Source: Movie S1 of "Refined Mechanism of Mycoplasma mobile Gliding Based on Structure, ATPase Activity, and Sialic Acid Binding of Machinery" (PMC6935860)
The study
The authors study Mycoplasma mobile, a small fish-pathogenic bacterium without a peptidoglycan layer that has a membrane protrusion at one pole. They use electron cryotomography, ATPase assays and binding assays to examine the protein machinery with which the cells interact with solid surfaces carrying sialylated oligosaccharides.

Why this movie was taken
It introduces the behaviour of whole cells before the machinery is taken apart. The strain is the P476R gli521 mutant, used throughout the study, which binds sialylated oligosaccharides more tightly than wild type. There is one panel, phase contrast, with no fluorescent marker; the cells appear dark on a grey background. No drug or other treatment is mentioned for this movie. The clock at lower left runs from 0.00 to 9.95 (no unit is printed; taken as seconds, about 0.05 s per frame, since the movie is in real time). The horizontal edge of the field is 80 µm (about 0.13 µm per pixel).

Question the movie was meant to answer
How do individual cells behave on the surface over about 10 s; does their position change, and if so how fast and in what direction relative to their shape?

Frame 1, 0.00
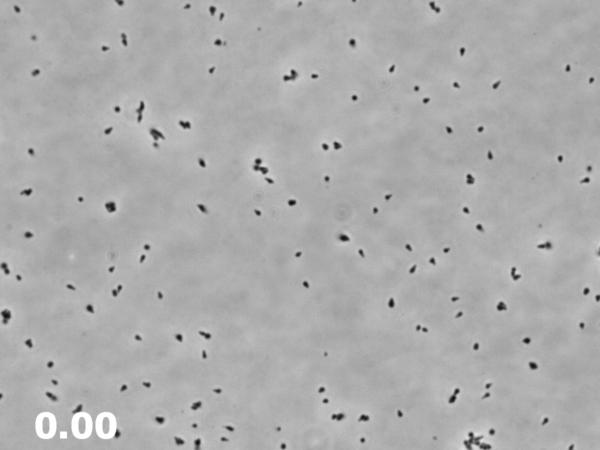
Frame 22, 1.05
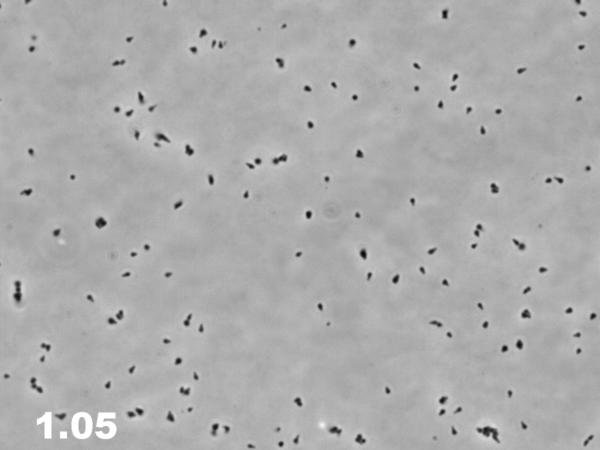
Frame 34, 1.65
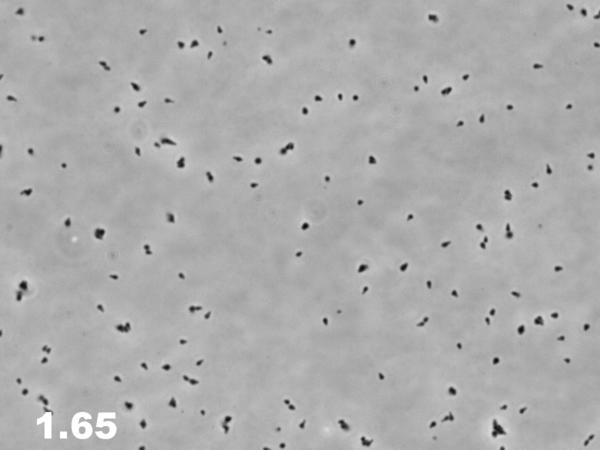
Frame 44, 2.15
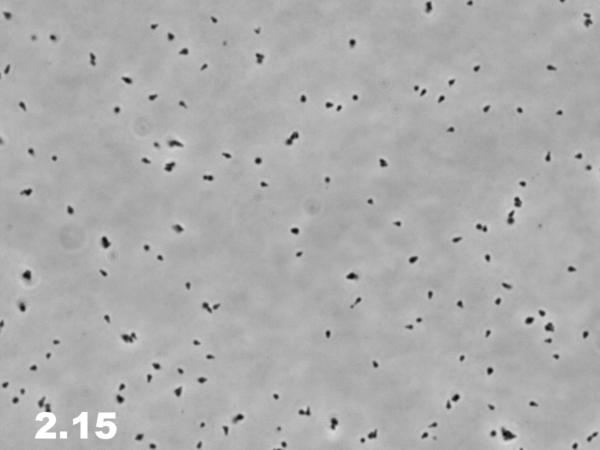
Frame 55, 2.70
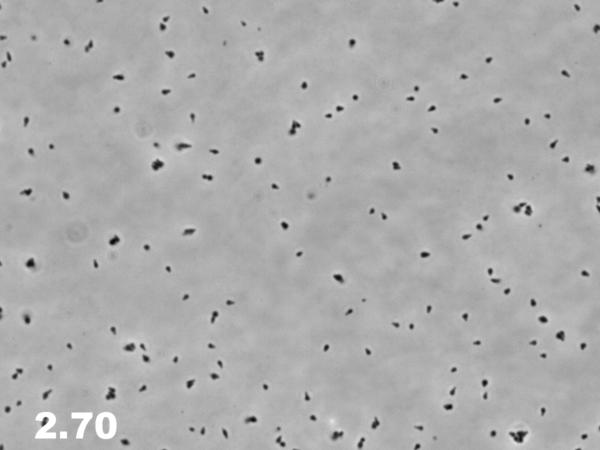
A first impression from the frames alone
One solitary cell glides round a nearly closed circle and retraces it. Seen in frames: the cell runs down-left, reaches the bottom of its loop near frame 34, the left near 63-69, the top near 96, the right near 134, the bottom again near 160 and the left again near 194. The second pass lies within roughly half a micrometre of the first. By-eye estimates from the close-up are a radius of about 3 µm, a lap of about 6.3-6.7 s and a speed near 3.1 µm/s, always clockwise as viewed. Inference: this is roughly 18° per µm, steeper than the population bias of about 11° in the notes, and unusually constant. A fixed asymmetry in this cell's machinery would give a constant radius, whereas random differences in leg pull should make the orbit wander. The notes report only a statistical turning bias, not closed orbits. It also passes close to the fixed cell and the large body without obvious change in path.

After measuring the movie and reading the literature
One bacterium glides in a near-circle, shrinking slightly
A single gliding bacterium traces about one and a half laps of a 3 µm circle, but its second lap is shifted and smaller, and it is only the steadiest of 18 cells in the movie that turn through a full circle.

Mycoplasma mobile glides towards its protrusion. The first reader saw one slender cell run round a nearly closed circle and retrace it, and suggested a fixed asymmetry in that cell.

The circling is real. Linking every cell gave one continuous 200-frame track with no swap or merge. The cell sweeps 550 degrees, clockwise as displayed, on a circle of 3.05 µm radius, with a lap of about 6.6 s at 2.88 µm/s. It passes a stuck cell once and a large body twice without detectable change in curvature.

The retracing is overstated. Laps lie 0.58 µm apart on average, up to 1 µm; the radius shrinks from 3.2 to 2.8 µm and local curvature swings between about 9 and 27 degrees per µm. A simulated perfect circle with the same localisation noise gives a curvature SD of 1.1 against 4.2 measured. The orbit wanders.

Nor is the cell a class apart. Of 70 clean tracks, 62 turn the same way on balance, 14 more tightly than this cell, and 6 with steadier curvature. Eighteen complete a full turn; this one closes best relative to its radius, 0.26, but the next is 0.28. Having been picked by eye, its first place is weak evidence.

Do cells carry their own bias? The tests disagree in strength. Without the five steepest of 48 tracks, the link between first and second half is not significant (r=0.27, p=0.08), and only 22 of 48 keep their rate within 5 degrees per µm. With all 48, r=0.55; 36 stay on the same side of the median; first and last thirds, separated by more than the roughly 1 s memory of the fluctuations, give r=0.51. Dropping frames near neighbours raises it. Forty-four isolated gliding heads in Movie S6 show the same, r=0.70, and one makes 1.7 laps of a small circle. So persistence for seconds is likely, mostly through steep turners. A constant radius is not supported.

The cause is untested. Body bend did not predict path curvature in 62 cells, though that measure had no positive control. Axis and heading differ as simple rigid geometry predicts.

The paper plots curved and looping traces in Fig 4A, including a closed circle made by a head, and a loop in Fig S3A, without discussing them in the passages found. The nearest paper opened describes ghosts rotating in place. Morio et al. 2016, devoted to gliding direction, could not be opened and may already cover this.

Verdict: a good example of curved gliding, neither a closed orbit nor a new behaviour. Minutes-long tracks would settle the persistence.

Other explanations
(1) No cell-specific bias: common one-way drift plus random turning, with this loop a lucky draw, about 22%. For: the cell was chosen by eye as the neatest; persistence is not significant without the 5 steepest cells; when the target's mean rate is given the fluctuations of 18 full-length tracks, 2 of 18 close at or below the target surrogate, the target itself and one other. Against: thirds correlation with a gap longer than the fluctuation time, and the S6 repeat.
(2) Steering by the fixed cell or large body, about 5%. Against: mean curvature 18.2 within 1.5 µm of the fixed cell, 16.5 within 2 µm of the body, 18.4 elsewhere, SD 4.5. Only one and two passes, so a small effect is not excluded.
(3) Identity swap, drift or tether, <2%: continuous track, drift <=0.4 px. Near the loop centre there is only a faint stationary smudge, with no visible link to the cell.
(4) Flow or swirl, <1%: neighbours move in other directions and the cell points along its path (mean offset 7 deg, SD 9).

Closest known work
Nearest opened: PMC6068192 (passages). Permeabilised M. mobile ghosts rotate at about 2 Hz around a tether or their middle. Same: persistent rotation from this machinery. Differs: pivoting in place, not gliding laps by intact cells. Left as new: the measured persistence of each cell's turning rate.
Morio, Kasai & Miyata 2016, 'Gliding direction of Mycoplasma mobile', J Bacteriol 198:283 (PMC4751794): not openable; citation confirmed in reference lists. From memory only, a lead: one-sided curvature of about 8 +/- 18 deg/µm, explained by tilted propulsion. It may already report per-cell bias, so novelty is unsettled; handedness cannot be matched because the optical orientation of Movie S1 is not known.
PMC4937208 (passages opened): directed leg binding; cites Morio; no trajectories found.
PMC11864180 (passages opened): motor structure; nothing on turning found.
PMC12956854, PMC13056149 (search openings only, not opened): turning in cyanobacteria and diatoms.

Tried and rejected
First tracker failed from a wrong start point; replaced by whole-field linking. Not supported: curvature change beside the fixed cell or body; length, area or aspect ratio predicting |curvature| (rho <=0.18, n=50), although the target is slender (96th percentile of aspect); body bend predicting path curvature (rho=0.03, n=62; target's bend is ordinary, 44th percentile, and of opposite sign). The bend measure had no positive control, and bend is small against the 0.13 µm pixel. The bent head of S6 is one example by eye and is no longer used as evidence. Axis-heading offset is explained by rigid geometry. S6 heads share no handedness (25 of 44 clockwise; 46% of 92).

